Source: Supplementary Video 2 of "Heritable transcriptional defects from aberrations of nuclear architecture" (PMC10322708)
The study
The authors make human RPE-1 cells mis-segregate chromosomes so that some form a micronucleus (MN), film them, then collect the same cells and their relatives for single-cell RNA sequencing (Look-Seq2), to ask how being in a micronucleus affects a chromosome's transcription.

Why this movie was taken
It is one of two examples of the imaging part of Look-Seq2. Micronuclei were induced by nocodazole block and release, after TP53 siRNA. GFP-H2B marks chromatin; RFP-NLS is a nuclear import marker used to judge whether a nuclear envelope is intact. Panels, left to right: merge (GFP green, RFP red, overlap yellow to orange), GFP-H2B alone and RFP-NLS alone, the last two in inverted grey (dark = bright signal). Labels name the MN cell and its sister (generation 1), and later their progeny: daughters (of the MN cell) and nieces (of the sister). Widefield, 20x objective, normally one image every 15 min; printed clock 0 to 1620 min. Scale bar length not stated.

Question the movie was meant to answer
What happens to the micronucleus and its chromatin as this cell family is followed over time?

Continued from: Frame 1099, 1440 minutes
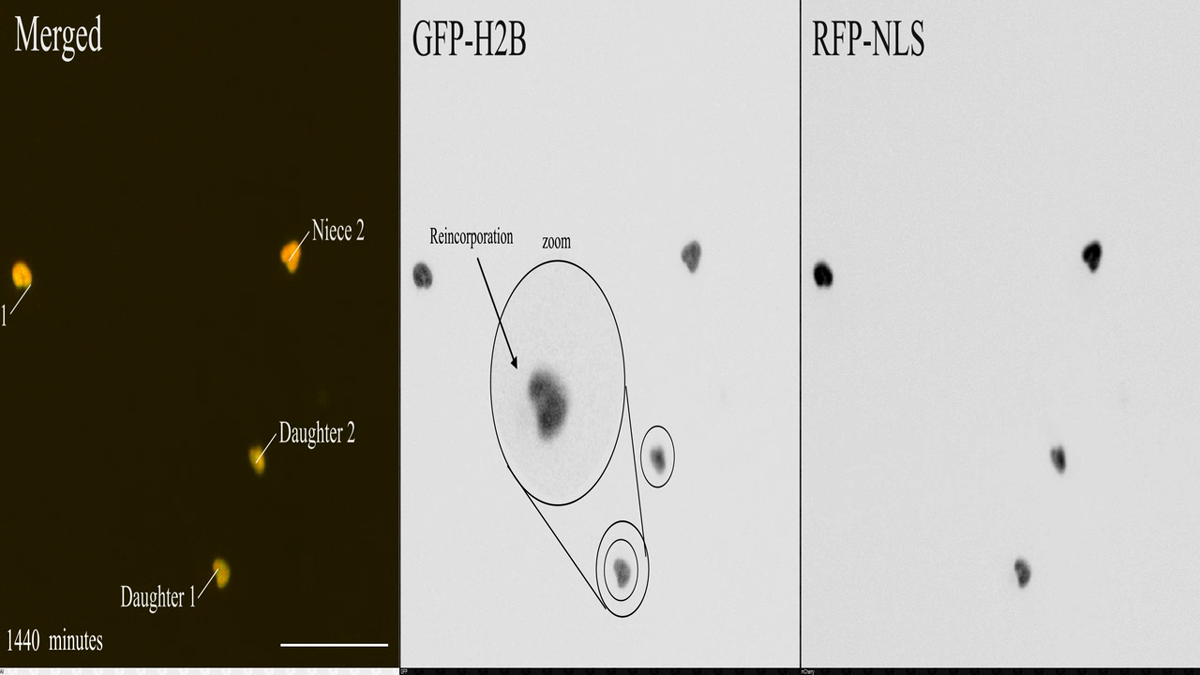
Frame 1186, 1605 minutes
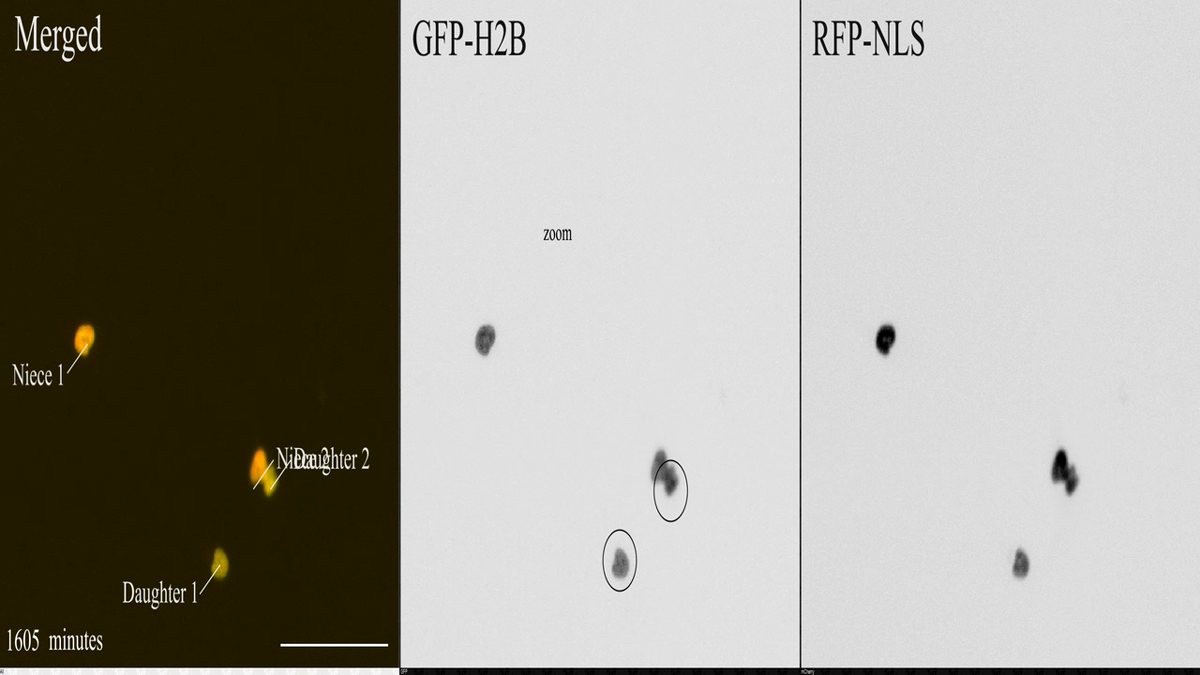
Daughter 1 is progressing through G1 with its genome still in one sealed nucleus, about 4.5 hours after the MN cell divided. The lobe seen at 1440 minutes smooths into an even, rounded outline by 1470 and never separates, so it was probably reversible bending and not a marker of the former micronuclear chromosome. No H2B body lacking RFP-NLS appears beside either daughter, which keeps reincorporation plausible, although H2B cannot show which chromosome sits where.

Niece 2 migrates steadily toward Daughter 2, and their nuclei lie side by side from about 1575 minutes. Each keeps its own RFP-NLS level, strong in Niece 2 and weaker in Daughter 2, so these are probably neighbouring cells in contact, with no sign of fusion. Both daughters still carry less reporter relative to H2B than the nieces. Daughter 1's total has risen only by about a tenth since 1395 minutes, so the daughters started with less and are adding little, probably through lower reporter expression. Reduced import is less likely, because both concentrate RFP-NLS well in their nuclei. Whether the chromosome's transcription recovered must come from sequencing.

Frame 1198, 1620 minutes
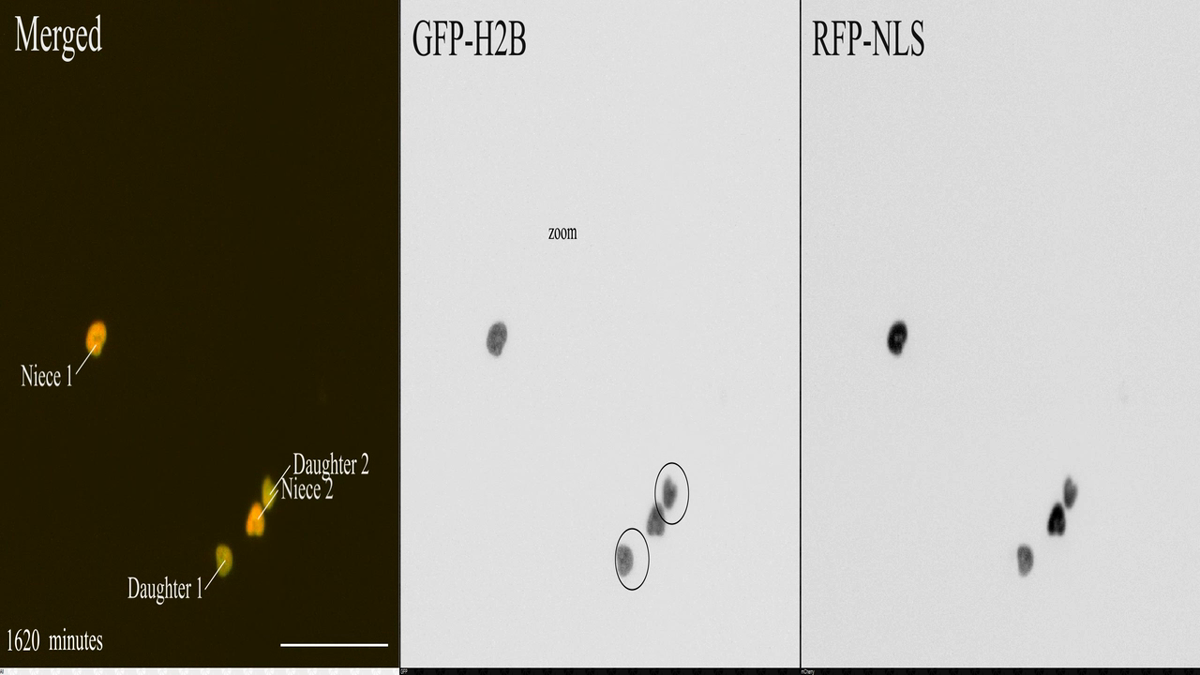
Niece 2 has migrated past Daughter 2 and now lies between the two daughters. Daughter 2's nucleus hardly moves, so Niece 2 is the active migrant. The two nuclei slide from side by side to nearly end to end, each keeping its own RFP-NLS level, strong in Niece 2 and weaker in Daughter 2. Mixed cytoplasm would tend to even out reporter over time, so this strengthens the reading of separate neighbours with no fusion. Niece 2's nucleus is cleft at its leading end yet sealed, probably a pre-existing lobe or bending as the cell moves.

Daughter 1 changes little. Its nucleus imports throughout, and no H2B body lacking RFP-NLS stands beside either daughter. The followed history therefore ends with a micronucleus that showed no restored import until mitosis, then no visible micronucleus in the daughters, consistent with the authors' reincorporation call. These markers cannot locate the former micronuclear chromosome or report its transcription; the sequencing must show whether its expression recovered.

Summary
The nuclear envelope gives chromatin a sealed compartment that keeps imported protein, and mitosis dismantles and rebuilds it. At 0 minutes two RPE-1 sisters had import-competent main nuclei. From about 75 minutes a small body beside the MN cell's nucleus carried both H2B and RFP-NLS, at first in the same proportion as the main nucleus. Its RFP-NLS was lower, about two thirds, from 105 to 180 minutes, when the authors' rupture label appears, and was gone by about 195 while its H2B remained. The body then stayed compact beside the nucleus, with no import recovery through 1275 minutes. Both main nuclei stayed sealed while changing shape, probably as the cells migrated.

The sister's envelope broke down by 1080 minutes and its chromosomes had separated by 1110. The MN cell followed, with breakdown by 1305, one chromosome mass at 1320 and two by 1335. Import restarted in both daughters within about 15 minutes, and neither showed a micronucleus through 1620. The micronuclear chromatin was probably enclosed with the other chromosomes.

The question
The movie largely answers this. The micronucleus began with some import, lost its reporter at about 180–195 minutes, and showed none afterwards; its chromatin remained a compact body for about 18 hours. The images at 75–105 and 180 minutes against 195, 285, 600, 735 and 1245 show this best. The body also changed place between 180 and 195, so a bleb mistaken for the micronucleus before then cannot be fully excluded, and weak later import could be missed.

The authors call reincorporation into Daughter 1. The single chromatin mass at 1320, the two masses at 1335–1350 and the absence of a separate body from 1395 to 1620 fit that call. H2B cannot identify the chromosome or its recipient, and transcription was not imaged.

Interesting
The partial fall in reporter before its complete loss might mean that the micronucleus leaked or imported poorly before it opened. Blur from the neighbouring nuclei makes me only moderately confident. Faster, higher-resolution imaging of import and of an envelope marker would test it.

The MN lineage carries less RFP-NLS. The MN cell entered mitosis with about two thirds of its sister's total, and its daughters recovered nearly all of that but added little, while the nieces were brighter at the same age. This points to lower reporter content and expression more than to faulty import. The difference is clear, its cause uncertain, and bright nuclei saturate the display. Many families measured at matched ages would test a link to the micronucleus.

The MN cell entered mitosis about 3.75 hours after its sister. Damage or incomplete replication might slow the cycle, but normal sister variability is equally plausible. I have low confidence in a causal link; many pairs with S-phase and damage reporters would test it.

The micronucleus stayed near the main nucleus for many hours while changing ends, once passing along the flank in about 30 minutes. Cytoskeletal confinement or shared rotation could explain this. I am moderately sure of the association. Faster 3D imaging with microtubule, actin or vimentin perturbation would test the mechanism.

